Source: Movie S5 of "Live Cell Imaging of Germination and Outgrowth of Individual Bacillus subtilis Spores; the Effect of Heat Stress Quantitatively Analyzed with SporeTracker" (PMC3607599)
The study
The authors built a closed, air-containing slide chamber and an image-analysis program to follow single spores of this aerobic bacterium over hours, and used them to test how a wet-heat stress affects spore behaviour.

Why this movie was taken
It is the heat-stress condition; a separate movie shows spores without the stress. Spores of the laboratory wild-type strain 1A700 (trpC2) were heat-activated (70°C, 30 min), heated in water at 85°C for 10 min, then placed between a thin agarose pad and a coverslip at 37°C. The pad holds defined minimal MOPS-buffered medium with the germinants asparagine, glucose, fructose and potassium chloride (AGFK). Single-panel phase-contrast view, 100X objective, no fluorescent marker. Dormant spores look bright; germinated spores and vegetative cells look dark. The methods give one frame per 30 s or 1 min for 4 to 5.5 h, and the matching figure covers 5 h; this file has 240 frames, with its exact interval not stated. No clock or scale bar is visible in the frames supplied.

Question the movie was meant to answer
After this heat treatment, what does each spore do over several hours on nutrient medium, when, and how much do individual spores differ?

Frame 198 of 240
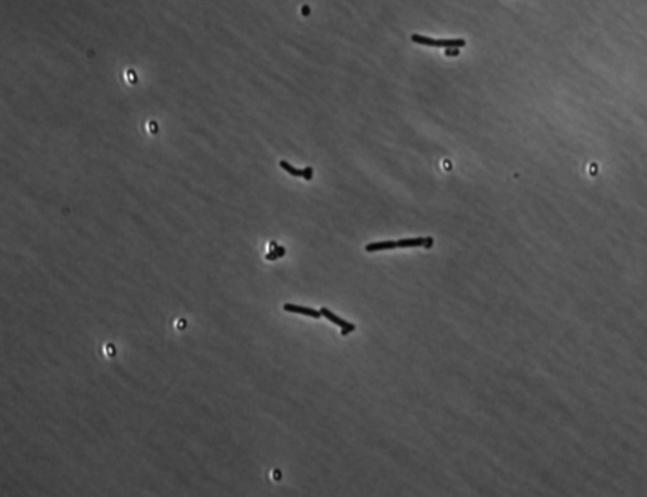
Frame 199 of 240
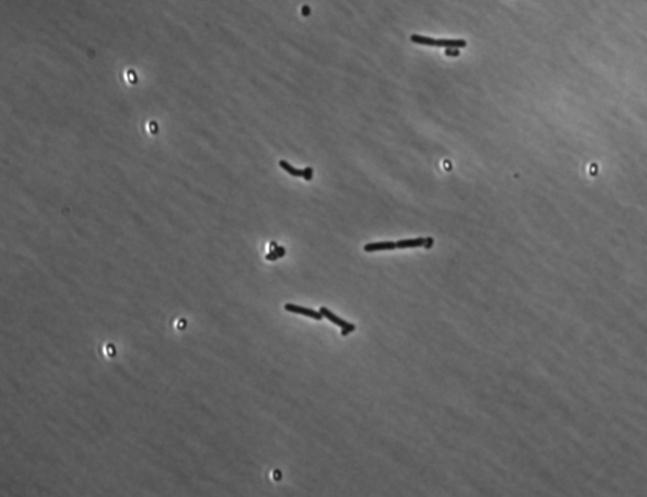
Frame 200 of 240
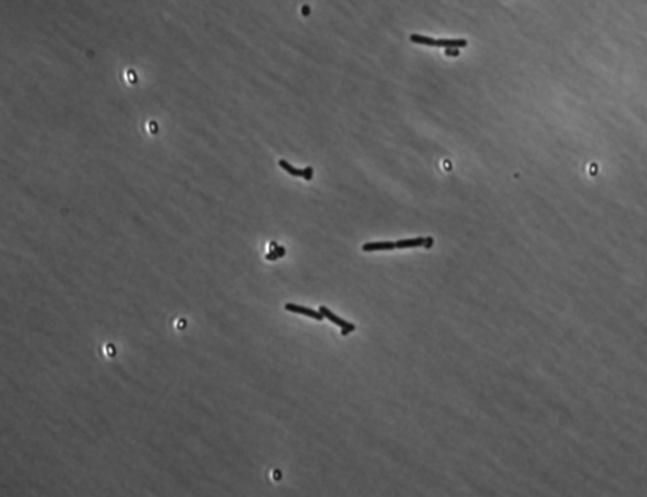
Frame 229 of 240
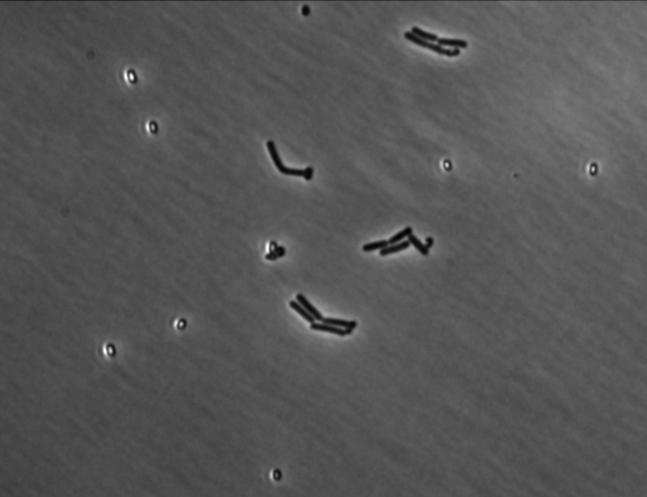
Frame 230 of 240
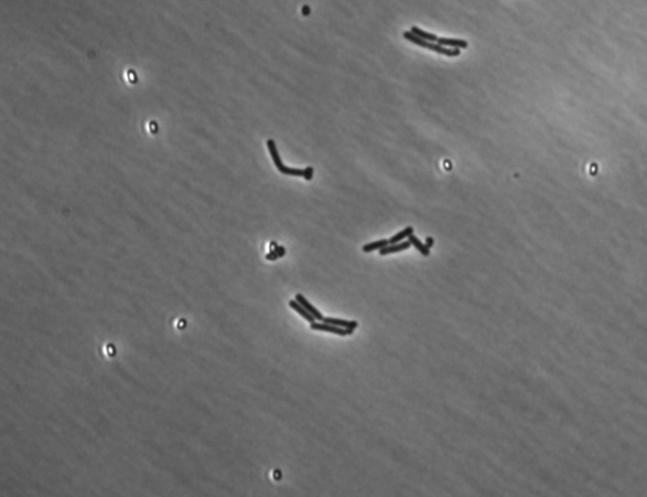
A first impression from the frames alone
The first division comes late and long, then divisions outpace elongation. Seen: the first cells reach a long rod before splitting around 189-205. Later divisions follow fast. In the line level with the cluster, the coat-end daughter already shows a gap near 212, only about 7-10 frames after it parted from its sister. The leader's line goes from one cell near 189 to about five by 240. At the notes' length doubling of roughly 35 frames, total length should rise only about 2.5-fold in that time. By eye, second-round mothers divide at about two thirds of the first mother's length. Inference: division is delayed relative to growth after outgrowth and then catches up by reductive division, perhaps because chromosome replication had run ahead, or because septa had formed well before the walls visibly split.

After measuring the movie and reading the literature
First division after sporing is longest
In five bacterial lines growing from spores, heated or not, the first cell grew long before its first visible split and its daughters split sooner and shorter, but ordinary cells newly placed on such a pad shortened by about the same proportion.

Two results limit this finding. Septum formation and DNA replication cannot be tested in these unlabelled movies. And the control that should lack the effect, vegetative cells, shows it too.

What is seen: in the heat-treated movie, 6 of 6 daughters in 3 measured lines split at a shorter length than their mother and sooner than one area doubling. First visible splits came at frames 192, 198 and about 201, at 68, 64 and 57-60 pixels; daughters split at 43-62 pixels, on average four fifths, not two thirds, of the first length. Two of the six shortened only about 10%, both touching the dead coat. Intervals were 15-31 frames, mean 24, against area doublings of about 43-60 frames, or 35-55 with the coat subtracted. Area about doubled from 189 to 240 while the leader went from one visible cell to five. The quoted 7-10-frame interval starts when sisters slide apart and is really about 15-18.

Heat is not needed: 4 of 4 daughters in 2 unheated lines behaved alike. The cleaner line first split at 68-72 pixels and again 15-17 frames later, with doublings of 29-34 frames up to the first split. Those split frames were partly judged by eye.

In the vegetative movie, 4 of 4 daughters in 2 colonies also shortened, from 45-49 to 33-41 pixels, about the same proportion, as doubling slowed from 34-42 to about 70 frames. So a drop in division length is not special to outgrowth. What differs is the absolute length: most spore lines start at 57-72 pixels, while separable colony cells on the unheated pad were mostly below 32. I therefore favour oversized cells returning to normal size, with an outgrowth-specific overshoot possible but unproven.

The source paper times the first division and fits colony area, giving 62 minutes per generation with or without heat (Figure 7). Figure 5 ends at about frame 190, as the first split appears. I did not view Figures 1, 3 or 6 and could not read Table S1. The nearest other paper opened says a spore carries no earlier division structure, which fits a late first division but does not test it. Adder-type size control, reported for this species (abstract only), would predict such shortening. I found no paper comparing first and second division lengths in outgrowth, after few searches. The result is real in the lines counted, modest, and expected in kind.

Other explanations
(1) An overshoot specific to outgrowth (about 0.2). For: longest first cells; S4 line C did not slow beforehand. Against: S3 shows the same ratio. 
(2) Growth slows on the pad and cells shorten to match (about 0.15 as sole cause; probably contributes). For: S3 doubling 34-42 then 46-49 then 68-72 frames; S4 line A 28 then 47-60; S5 lines also slow by about 2-20% at 190-215, and the leader and level lines more after 215 (54 and 73 raw). Against: S4 line C at 29-34 frames until its first split. 
(3) Septa form early but walls part late in the first round (about 0.1 as sole cause). Faint notches precede the gap by 5-10 frames. The needed test, a membrane dye or FtsZ label, cannot be run here. A constant delay would not give falling lengths. 
(4) Replication running ahead: cannot tell; needs a nucleoid label. 
(5) Heat injury: disfavoured, as 2 of 2 unheated lines measured do the same. 
(6) Coat at one end inflating length: affects leader coat-side and far-left cells; not the other four daughters (0.68-0.78).

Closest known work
Nearest opened: PMC3607599 (opened; source): times the first division and fits area in these cells; no division lengths or second intervals. PMC5108771 (opened, passages): says the spore lacks any division structure, so outgrowth is not influenced by an earlier division; the passages give no first-versus-second division length. What is left as new is only the measured length drop and short interval in a few lines. PMC6813450 (abstract only): adder size control in B. subtilis, which would predict oversized newborns shortening over generations; not about outgrowth. PMC6182552, PMC12029834 (search abstracts only): DNA damage and delayed outgrowth. PMC6002552 (search abstract only): SporeTrackerX and compounds.

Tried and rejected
First crops missed the lines and were redone. Automatic whole-field lengths select short isolated cells; rough reference only. Microns not claimed; equal pixel size across movies is assumed. The gap-contrast measure failed on most S4 and several S3 cells (0.02-0.13), so those split frames were taken by eye, and their lengths are less certain. S4 line C growth after frame 213 was not measured. S4 line A's odd slow-then-fast growth (47-60, then 31 frames) was checked for a splice: no image jump found, a changed frame interval not excluded. Lines in S4 and S3 were chosen for being isolated, not at random. An earlier wording that S3 shows a weaker effect was dropped: its ratios match S5.

